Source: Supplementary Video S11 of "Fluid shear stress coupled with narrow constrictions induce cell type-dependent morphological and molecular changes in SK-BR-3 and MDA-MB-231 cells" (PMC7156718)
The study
The authors push suspended human breast cancer cells, epithelial-like SK-BR-3 or mesenchymal-like MDA-MB-231, through microchannels as a minimal model of blood microcirculation. They film the passage and examine the cells' shape, DNA damage response and gene expression afterwards.

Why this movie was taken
It is an example of the recordings used to track cell position over time. One SK-BR-3 cell (about 15 µm across in suspension) is driven through a "Confined – type 2" channel at a low applied pressure of 1 kPa. The channel is 420 µm long and 15 µm high, with seven constrictions, each 6 µm wide at its narrowest and 40 µm long, separated by chambers 26 µm wide and 20 µm long. Walls are coated to be non-adhesive. Transmitted-light view, no fluorescent marker; single panel, channel horizontal, cell starting at the left. Acquired at 100 frames per second; the printed clock runs from 0.00 to about 39 s. No scale bar.

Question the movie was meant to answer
How do the cell's position, speed and shape change over time as it travels along a channel with repeated constrictions?

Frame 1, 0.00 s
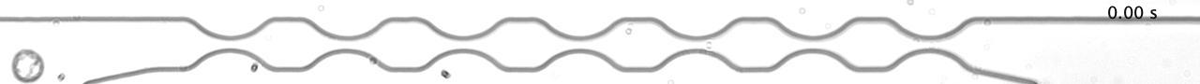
A single SK-BR-3 cell is about to be pushed through a row of gaps narrower than itself, much as a circulating tumour cell meets capillary-sized vessels. Its resistance should come from three parts: the actomyosin cortex under the membrane, which holds a suspended cell round by tension; the viscous cytoplasm with its keratin network; and the nucleus, usually the largest and stiffest body inside. Because the walls are non-adhesive, the cell has little to crawl on, so fluid pressure should drive its transit and its mechanics should set the pace. Entering a 6 µm gap means elongating, drawing extra surface from membrane folds and probably deforming the nucleus. The chambers between gaps give it brief room to recover, so seven repeats test whether it rounds up again or keeps its deformation and passes later gaps more easily. The low 1 kPa pressure should make any slow, viscous part of the response easier to see.

At 0.00 s the cell is still unconfined by the side walls. It sits in the wide inlet before the first constriction, with a nearly circular outline, as expected if cortical tension dominates. Its interior looks granular, but the unlabelled image does not identify the nucleus. All seven constrictions are free of cells.

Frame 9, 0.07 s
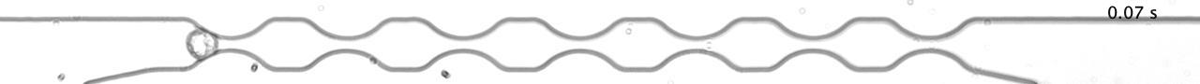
The fluid carries the SK-BR-3 cell through the inlet and delivers it to the mouth of the first constriction. It covers roughly 90 µm in 0.07 s, judging from the known channel dimensions, or more than 1 mm/s on average. That is far faster than any cell can crawl, so this is passive transport, and the cell's mechanics have hardly been tested yet.

The cell is now lodged between the converging walls and still almost round, with no obvious tongue reaching into the 6 µm gap. Cortical tension is therefore probably still holding its shape.

From here the load changes. As the cell begins to plug the opening, more of the 1 kPa should fall across its body, pushing its front into the gap while the cortex, cytoplasm and nucleus resist. Some fluid may still leak past its edges. Whether it now stalls or slips through will show how quickly it can deform.

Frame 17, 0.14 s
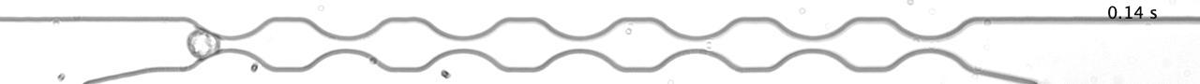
The SK-BR-3 cell has stalled at the mouth of the first constriction. After covering about 90 µm in the previous 0.07 s, it advances by no more than a micrometre or two in this interval. It stays nearly round against the converging walls, with no clear tongue in the gap. The limit on its transit has therefore switched from the flow that carried it to its own resistance to deformation.

On this timescale, the tensed cortex and viscous cytoplasm probably hold back the front. The nucleus may not yet be engaged, since so little of the cell has entered the gap. The frames cannot separate these contributions, and fluid leaking past the cell could also lower the pressure acting on it.

Two outcomes remain open: slow creep into the gap would point to viscous flow of the cell body, whereas a lasting halt would suggest that cortical tension or another elastic element balances the load.

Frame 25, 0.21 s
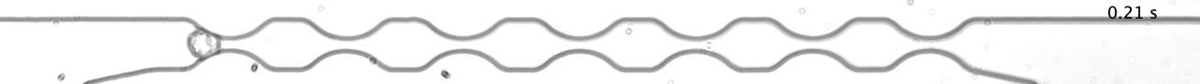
The SK-BR-3 cell is already creeping into the first constriction, but its entry is slowing fast. Over this 0.07 s its front advances about 0.4 µm, roughly a third of its advance in the previous 0.07 s, while its rear holds still. The cell therefore lengthens slightly, although it remains nearly round and has no distinct tongue in the 6 µm gap.

Such rapid slowing argues against a simple drop of constant viscosity and fits a viscoelastic body: a quick elastic yield of cortex and cytoplasm first, then slower flow as more of the cytoskeleton takes up the load. The narrowing walls would add resistance too.

Cortical tension alone is unlikely to hold the cell. Rounded HeLa cells have a surface tension of about 0.2 mN/m in interphase and 1.3–1.6 mN/m in mitosis (PMC4148660), and a rough estimate suggests that even about 1 mN/m could not balance a full 1 kPa at this gap. Continued creep is therefore my guess, unless fluid leaking past the cell or resistance elsewhere in the channel leaves much less pressure acting on it.

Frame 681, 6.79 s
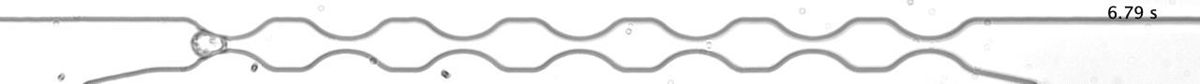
The SK-BR-3 cell is slowly flowing into the first constriction, so the stall is not a complete elastic halt. Over about 6.6 s its front moves roughly 3 µm into the narrowing funnel and its rear about 2 µm. The round cell has become a teardrop, with a blunt, tapered front and its bulk still outside the 6 µm gap.

The advance is front-loaded. Nearly half of it comes in the first second, at about 1.5 µm/s, after which the front settles to about 0.3 µm/s, several thousand times slower than the arrival. This supports the earlier guess of viscoelastic creep: the cortex and cytoplasm probably yield first where links are weakest, then more slowly as actin crosslinks slip and internal material rearranges under sustained pressure. Myosin and actin turnover could contribute over seconds, but passive deformation is enough to explain the change.

The front is still moving at about 0.3 µm/s as the interval ends, so the teardrop is not yet a balance with the pressure. The nucleus cannot be identified, but if it lies in the wide rear, its squeeze is still to come.

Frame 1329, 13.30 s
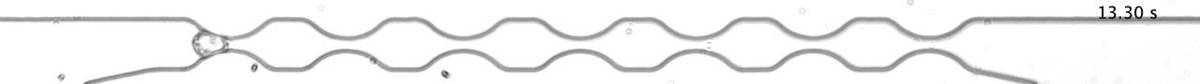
The SK-BR-3 cell creeps on briefly and then almost halts in the first constriction. Over 6.5 s its front gains about 0.9 µm and its rear about 0.5 µm, but most of this comes before about 8.5 s, at roughly 0.35 µm/s. From then until about 13 s both ends move at no more than about 0.03 µm/s. The cell remains a teardrop, its slightly longer nose reaching toward the narrowest part of the 6 µm gap while most of its volume stays in the funnel.

Slowing creep is expected of living cells under constant stress, whose deformation often follows a weak power law of time (PMC8523554): weak cytoskeletal links give way first, leaving longer-lived actin and keratin structures to carry the load. A roughly tenfold drop within about a second is sharper than such a law predicts. It could mean that something stiffer, perhaps the nucleus, has met the walls, or that tension at the more curved nose is approaching balance with the pressure. A fall in the driving pressure, which is not recorded here, would also stop both ends together. Continued arrest would favour a near-balance, whereas renewed entry would suggest a barrier that yields.

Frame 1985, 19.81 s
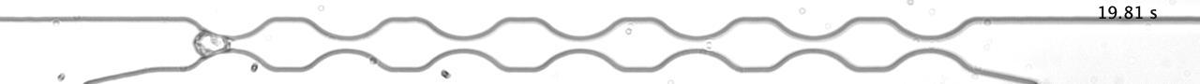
The SK-BR-3 cell has resumed its creep into the first constriction. After the near-halt, from about 13 s its front advances steadily at about 0.14 µm/s and its rear at about 0.1 µm/s, so over 6.5 s they gain roughly 0.9 and 0.7 µm. The nose reaches the narrowest part of the 6 µm gap at about 17 s, while most of the volume is still in the funnel and the cell keeps its teardrop shape.

Renewed entry weakens the idea that the cell had settled into a balance with the pressure: something that held it has given way or rearranged. The rear nearly keeps pace, so the bulk is being drawn into the funnel rather than only the nose stretching. Slow cytoskeletal remodelling under load could allow this, and so could a small change in the driving pressure. The granular interior keeps almost the same pattern as the cell moves, which argues against much internal flow or rotation; the nucleus still cannot be identified.

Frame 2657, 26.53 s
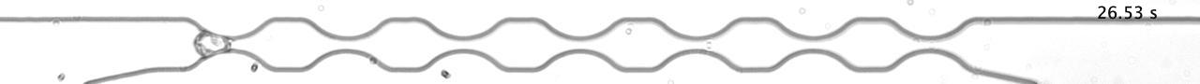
The SK-BR-3 cell has almost stopped again in the first constriction. Over 6.7 s its front gains only about 0.4 µm and its rear about 0.2 µm, and from about 20.5 s the front averages only about 0.03 µm/s, a quarter of its previous rate. It keeps its teardrop shape, with its nose just beyond the narrowest part of the gap and most of its volume still in the funnel.

Entry is therefore stop-and-go: this is the second near-halt, after a spell of steady creep. That suggests a series of small yields rather than smooth viscous flow, with the load passing each time to longer-lived actin and keratin structures, or a nucleus wedged between the walls, although it cannot be identified here. Unrecorded changes in pressure could produce the same pattern. Getting the nose past the narrowest point has not freed the cell, so the resistance now probably lies in the wider body behind it. The granular interior is almost unchanged, giving no sign of internal flow. Whatever holds the cell, about 26 s of sustained pressure has not yet overcome it.

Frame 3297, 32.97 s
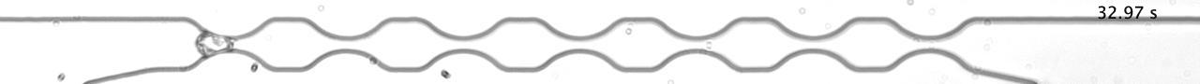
The SK-BR-3 cell starts to yield at the first constriction after its long near-halt. Until about 29.5 s it barely moves, but then its entry speeds up: the front creeps at about 0.2–0.5 µm/s around 30–31.5 s and at 0.7–0.8 µm/s over the last second. In all the nose gains about 1.3 µm and the rear about 1 µm. The body is more wedge-shaped, with its nose about 2 µm past the narrowest point and much of its volume still upstream.

Acceleration under an unchanged nominal pressure rules against a lasting balance and is the opposite of the slowing creep that followed first contact. The resisting element is probably giving way, through slippage or loss of cortical actin and keratin links, or as the stiffest part of the body, possibly the nucleus, begins to fit the gap. Geometry could add to this, since the nose now lies where the walls diverge and a growing share of the cell no longer has to be squeezed. The granular interior is carried forward with little change of pattern, and the nucleus remains unidentified. The cell has not yet slipped through, but it is no longer held.

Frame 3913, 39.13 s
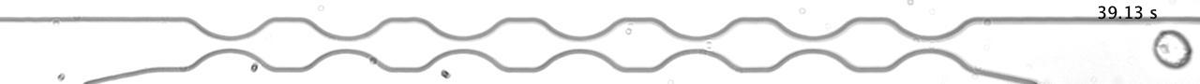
The SK-BR-3 cell breaks free of the first constriction, crosses the other six in about one second and is rounding up in the outlet. At the first gap its creep keeps accelerating, from about 1 µm/s at 33–36.5 s to 8 µm/s just before release at about 37.95 s, after nearly 38 s there. It lets go as its mid-body crosses the narrowest point, having narrowed to a dumbbell about 22 µm long. Beyond that position the diverging walls should push it forward, so slow yielding probably ends in a geometrical release.

Each later gap takes only about 0.13–0.22 s. The cell slows to roughly 40–110 µm/s in several throats and tilts in the chambers but stays elongated, about 22 by 12 µm, although they give room to round up. It spends less than about 0.2 s between throats, so it meets each gap already shaped to fit. HL-60 cells that fully recovered between two constrictions entered the second no faster than the first (PMC4778142), which favours retained shape over lasting softening, though softening is not excluded.

The cell leaves at nearly 1 mm/s. In the outlet its outline widens from about 21 by 15 to 21 by 18 µm within 0.07 s, becoming almost circular. Such fast recoil suggests stored elastic energy and surviving cortical tension, though its long axis also turns, so tumbling may contribute. The outline is larger than the 17 µm circle that arrived; flattening, swelling or focus could explain this. The nucleus and any damage remain unresolved.

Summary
An SK-BR-3 cell in suspension is carried passively by flow until a gap is narrower than its body; its deformability then sets the pace. This cell reached the first constriction by 0.07 s, travelling at over 1 mm/s, and stayed there for nearly 38 s. Its entry began quickly and slowed: the front crept at about 1.5 µm/s in the first second and 0.3 µm/s by 6.79 s, as the round cell became a teardrop. It then advanced in stops and starts, almost halting at about 8.5–13 s and 20.5–29 s, with creep near 0.14 µm/s between. From about 30 s entry accelerated, to 1 µm/s and finally 8 µm/s. Slow yielding of the actin cortex and keratin-rich cytoplasm probably allowed this, with the nucleus as a possible further barrier, but neither the nucleus nor any cytoskeletal structure can be identified.

The cell let go at about 37.95 s, when its mid-body, not its nose, passed the narrowest point; the nose had passed it about 20 s earlier. It then crossed the other six gaps in about 1 s, still elongated, left at nearly 1 mm/s and recoiled towards roundness by 39.13 s.

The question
The movie answers the question for this cell. Position changed in a fast–slow–fast pattern: arrival (0.00–0.07 s), decelerating, stop-and-go and then accelerating creep at the first constriction (0.07 to about 37.95 s), then six further gaps at about 0.13–0.22 s each, some 200 times quicker than the first. In later gaps it slowed to roughly 40–110 µm/s in several throats and sped up between them. Shape went from round to teardrop (by 6.79 s), to dumbbell in the first throat, to an elongated body of about 22 by 12 µm in the chambers and a dumbbell again in the throats, and back to nearly round in the outlet.

One cell cannot establish typical behaviour. Another movie of the study shows the same order of delays in a different cell type at higher pressure: an MDA-MB-231 cell at 10 kPa in the same channel design sat for more than 1 s in the first gap and crossed the other six in about 0.6 s.

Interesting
First, the cell passed later gaps far faster than the first. The speed difference is clear. It had less than about 0.2 s between throats and stayed elongated, so retained shape is the simplest explanation; HL-60 cells that recovered fully between two constrictions gained no speed (PMC4778142). Softening of the cortex is not excluded. Varying the time spent in a longer chamber before a second gap, with and without actin inhibitors, would help separate the two.

Second, entry slowed, paused twice and then accelerated under a nominally constant pressure. Slowing fits the weak power-law creep common in cells (PMC8523554), whereas the pauses and late acceleration suggest barriers that yield, perhaps the nucleus. Pressure changes could also contribute. Recording the pressure and labelling the nucleus would test this.

Third, the cell widened from about 21 by 15 to 21 by 18 µm within about 0.07 s of leaving, despite nearly 38 s of squeezing, so part of the deformation was probably stored elastically. I am moderately confident, because tumbling could mimic rounding. Its outline was also about a third larger in area than on arrival, with a less coarsely granular interior. Flattening, swelling, focus or orientation could explain this, and my confidence in a real change is low. Volume imaging with nuclear and membrane-integrity dyes before and after passage would test it.

